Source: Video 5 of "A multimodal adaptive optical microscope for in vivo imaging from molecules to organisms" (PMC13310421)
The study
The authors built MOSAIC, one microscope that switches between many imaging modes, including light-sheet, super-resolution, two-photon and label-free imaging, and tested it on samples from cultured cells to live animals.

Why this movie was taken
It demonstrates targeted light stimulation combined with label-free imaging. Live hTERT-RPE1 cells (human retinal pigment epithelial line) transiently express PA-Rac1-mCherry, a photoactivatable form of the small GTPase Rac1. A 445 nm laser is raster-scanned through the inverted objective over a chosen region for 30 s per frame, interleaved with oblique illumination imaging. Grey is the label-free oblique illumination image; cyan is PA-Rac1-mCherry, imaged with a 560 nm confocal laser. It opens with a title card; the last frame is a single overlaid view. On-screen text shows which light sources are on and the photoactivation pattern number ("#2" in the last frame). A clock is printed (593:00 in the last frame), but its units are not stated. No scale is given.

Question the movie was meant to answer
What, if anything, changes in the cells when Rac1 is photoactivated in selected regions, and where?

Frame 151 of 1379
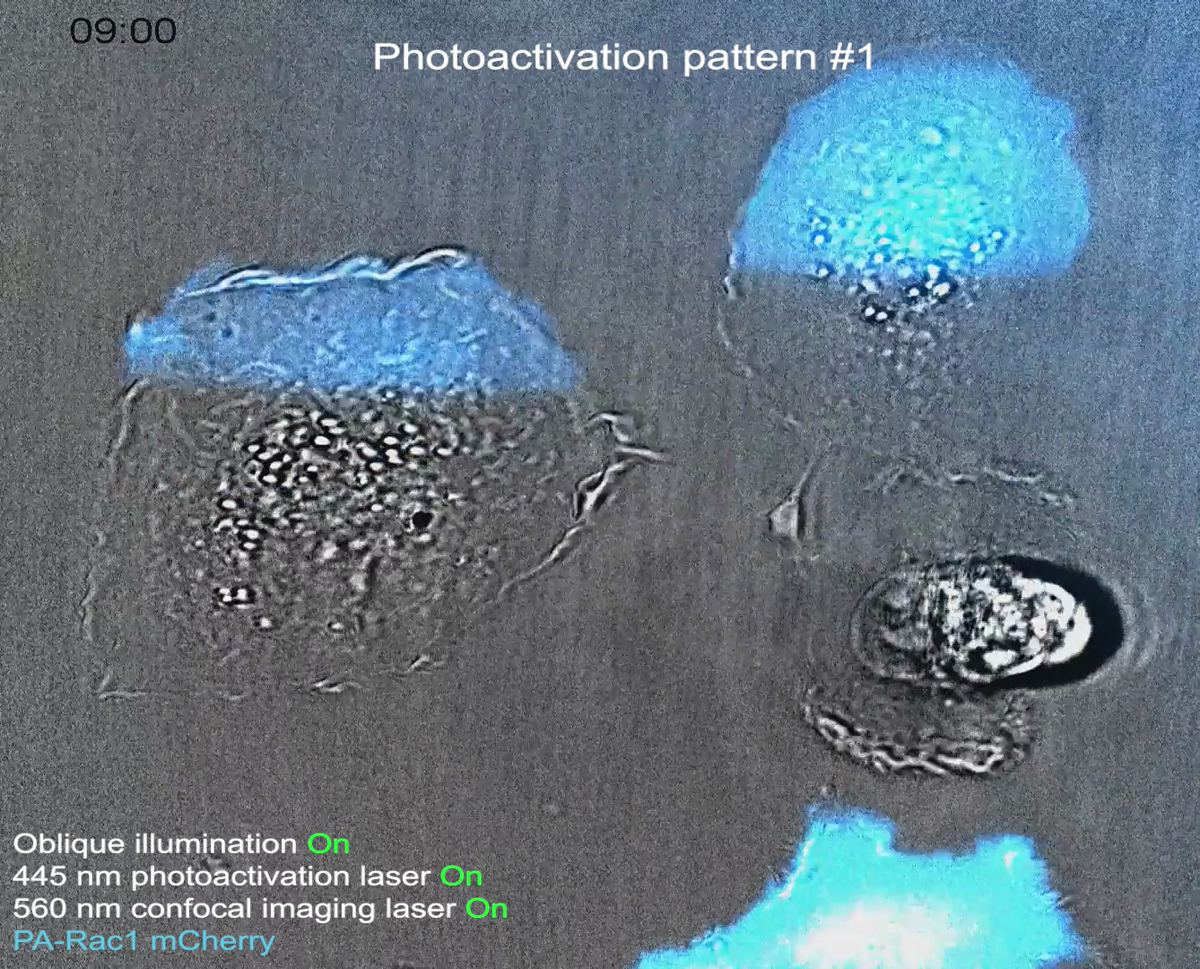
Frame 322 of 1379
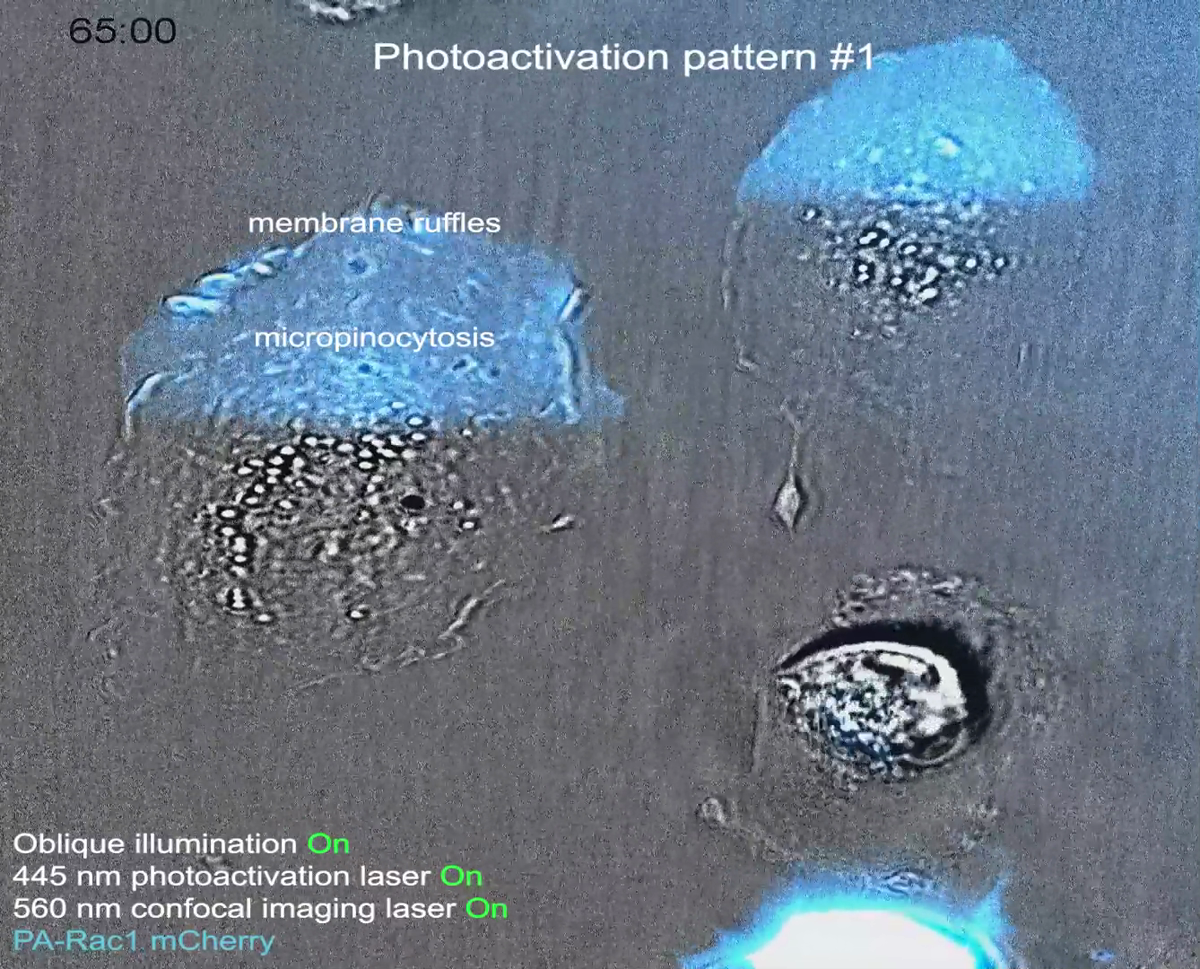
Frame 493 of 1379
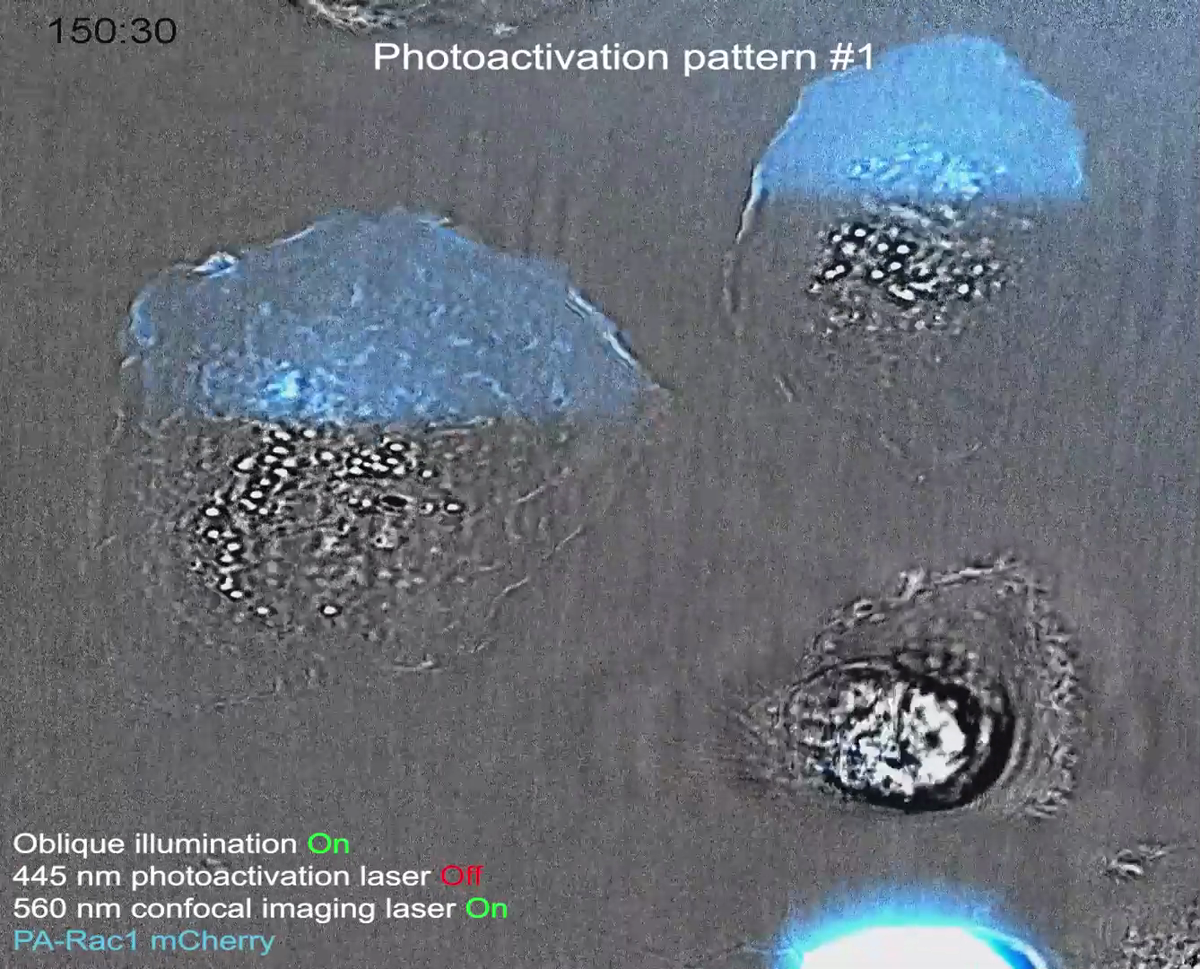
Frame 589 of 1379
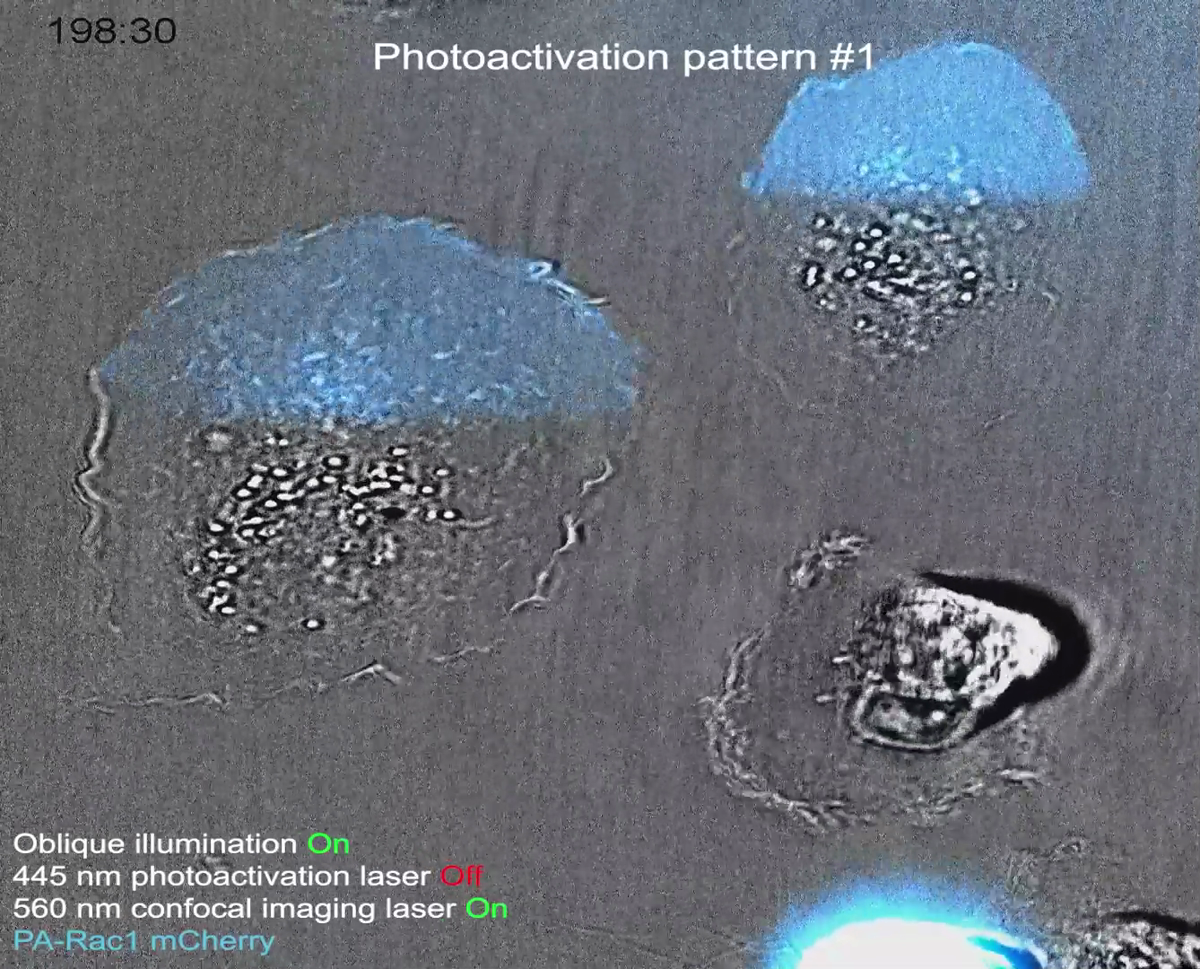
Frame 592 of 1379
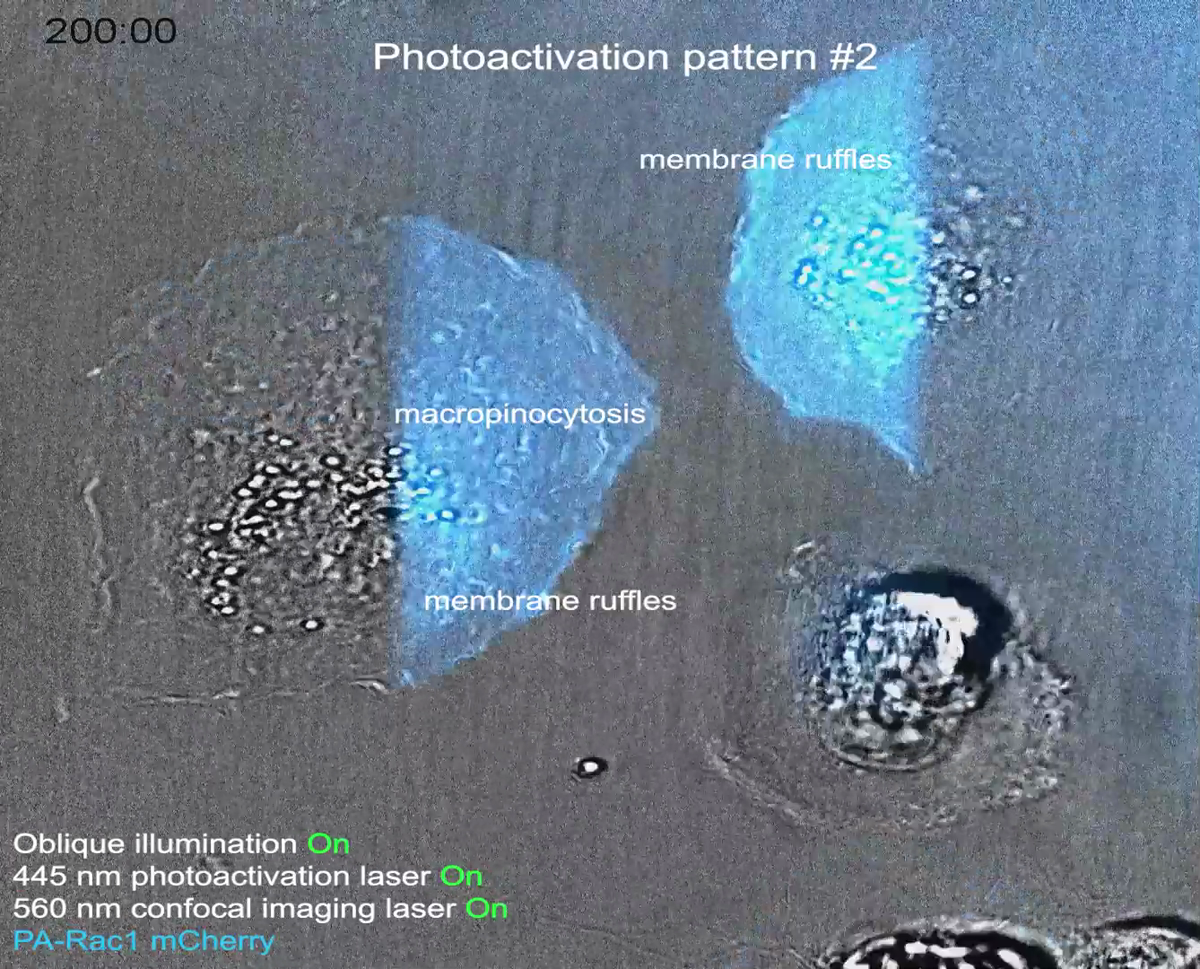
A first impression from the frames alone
A single lamella travels repeatedly around the cell, whether the activation laser is on or off. Seen: the lamella circles the body for several laps, reaching the right side near 62:00, 96:00, 144:00, 177:00 and 203:00, while the thick body shifts to the opposite side. It had reversed near 42:00. The laps continue through 445 nm switch-off and switch-on. Established: excitable actin networks with delayed inhibition can produce travelling edge waves. Inference: this cell may hold one rotating wave that never settles into a front. Lap times vary from 26 to 48 minutes, so it is not a precise clock. Stray 445 nm or 560 nm exposure and faint mCherry in the cell are confounds.

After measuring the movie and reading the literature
One cell's protruding skirt circles it repeatedly
In one compact, poorly spread human cell beside the light-stimulated cells, a thin skirt of membrane swept around the cell in the same direction in five successive passes, about 25 to 47 minutes apart, and kept doing so while the blue laser was off.

Some tests could not be run: no actin or Rac reporter, no inhibitor and no unilluminated cell is available, and no other movie offers a fair comparison (Video 8). What follows is one cell in one movie, and its cause is untested.

A compact, refractile cell sits at the lower right, beside the stimulated cells. It puts out a thin, ruffle-edged lamella on one side, and that lamella moves around the cell.

I measured how far the lamella reaches beyond the thick body at each angle over time. Between 9 and about 42 min the lobe drifts clockwise, then turns back. From about 55 min it travels counter-clockwise. From 60 to 240 degrees onset never runs backwards in five of five passes, which come 37, 47, 30 and 25 min apart. A sixth, 26 min later, is not strictly ordered. The clock reads minutes and seconds, since the table lists 30 s frames.

The other half of the loop rests on the eye. Onsets there were mostly undetected, but in three handovers the edge runs along the bottom and up the right. In two earlier ones a new lobe rises on the right while the old one persists. So 'a single lamella' is approximate, and rigid spinning is unlikely. The body lies opposite the lamella and makes about four orbits.

Blue light is not the pacemaker: the 445 nm label is Off from 104 to 200 min, and direction is significant in that window (p=0.014, uncorrected). The other windows and the whole record do not reach 0.05. The laps began with the laser On, so a role in starting them is not excluded; 514 and 560 nm light continued, and weak PA-Rac1 cannot be ruled out under a bright neighbour's haze. The large spread cell showed no direction while Off (0.01 against 0.44), though measured by edge texture rather than extent. After a neighbour makes contact, about 245 min, regular laps are no longer readable.

I infer a self-sustained protrusion wave (about 0.6). Mechanical re-polarisation by the shifting body is the main rival (about 0.25), and this movie cannot separate them.

The passages I read do not mention it, and Supplementary Fig. 13 is cropped to the large cell. The nearest paper opened reports travelling protrusion waves in keratocytes, with 100-400 s periods along the front; rotating PIP3 waves are described on model membranes. What is left as new is slow, whole-lap circling of a lamella in one cell: a new case of a known kind.

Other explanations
1. Mechanical re-polarisation: body position and tension bias where the next lobe forms, with no chemical wave. About 0.25. For: the body orbits and lies opposite the lamella; at two handovers a new lobe appears ahead without visible continuity. Against: nothing separates it cleanly from the wave reading, and both may act together.
2. Independent random protrusions. About 0.05. For: windowed significance is weak outside the Off period. Against: five ordered passes, and p=0.014 Off.
3. Rigid spinning of the whole cell. About 0.05. For: a nucleus-like inclusion changes position. Against: old and new lobes coexist.
4. Paced by 445 nm. About 0.03. Against: laps continue Off. Chronic light remains a confound: 514 nm oblique light throughout and 560 nm scanning in the regions. Weak PA-Rac1 expression cannot be excluded: body cyan is up to about 7 grey levels above background while Off, under haze from a saturated neighbour.
5. Drift, focus or replay artefact. About 0.02. By eye neighbouring cells do not move with it, and no repeated frames were flagged.

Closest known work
Nearest opened: PMC3086868 (keyword passages): keratocytes on high adhesion show travelling waves of protrusion along the leading edge, with protrusion oscillating every 100-400 s. Same: protrusion travelling along the edge. Differs: fish cells, minutes rather than tens of minutes, and along the front of a migrating cell rather than whole laps.
PMC11079865 (keyword passages): excitable PIP3 waves on model membranes, with rotating waves, and citing that larger cells give rotating waves. Same: a wave circling the periphery. Differs: lipid signal, no lamella.
PMC6705860 (keyword passages): microglia peripheral ruffles (about 6 s) and dorsal waves (about 2 min); states as background that ruffles 'travel around the cell periphery'. Differs: far faster, no multi-lap lamella.
Opened without a relevant passage: PMC7929972 (theory, spiral waves in its title), PMC2645504 (no match), PMC3305346 (no match; abstract in a check reports shape waves in Dictyostelium), PMC6799977 (references only), PMC7380942.
Abstract only: PMC4029798 (PA-Rac1 in PC-3 cells, local lamellipodia).
Left as new: a slow, multi-lap circling of a whole lamella in one cell of a human RPE1 culture.

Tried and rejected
The first-harmonic phase was rejected as a lap counter: two versions gave 4.6-4.7 net turns but disagreed in between, because two lobes coexist at handover.
Following the laps after 245 min failed: the neighbour's texture fills the lower sector.
The large spread cell was used as a partial control. It was measured by edge texture in a fixed annulus, not by lamella extent, so the comparison is not like for like. In the Off window it gave asymmetry 0.01 with no ordered shift, against 0.44 for the circling cell at the same time sampling. Its values in the other windows (0.14 and -0.28) are contaminated by printed captions and were not used.
The upper-right cell was not measured: that script gave no output. Another script failed on a filter argument.
Pacing by the blue laser was rejected.

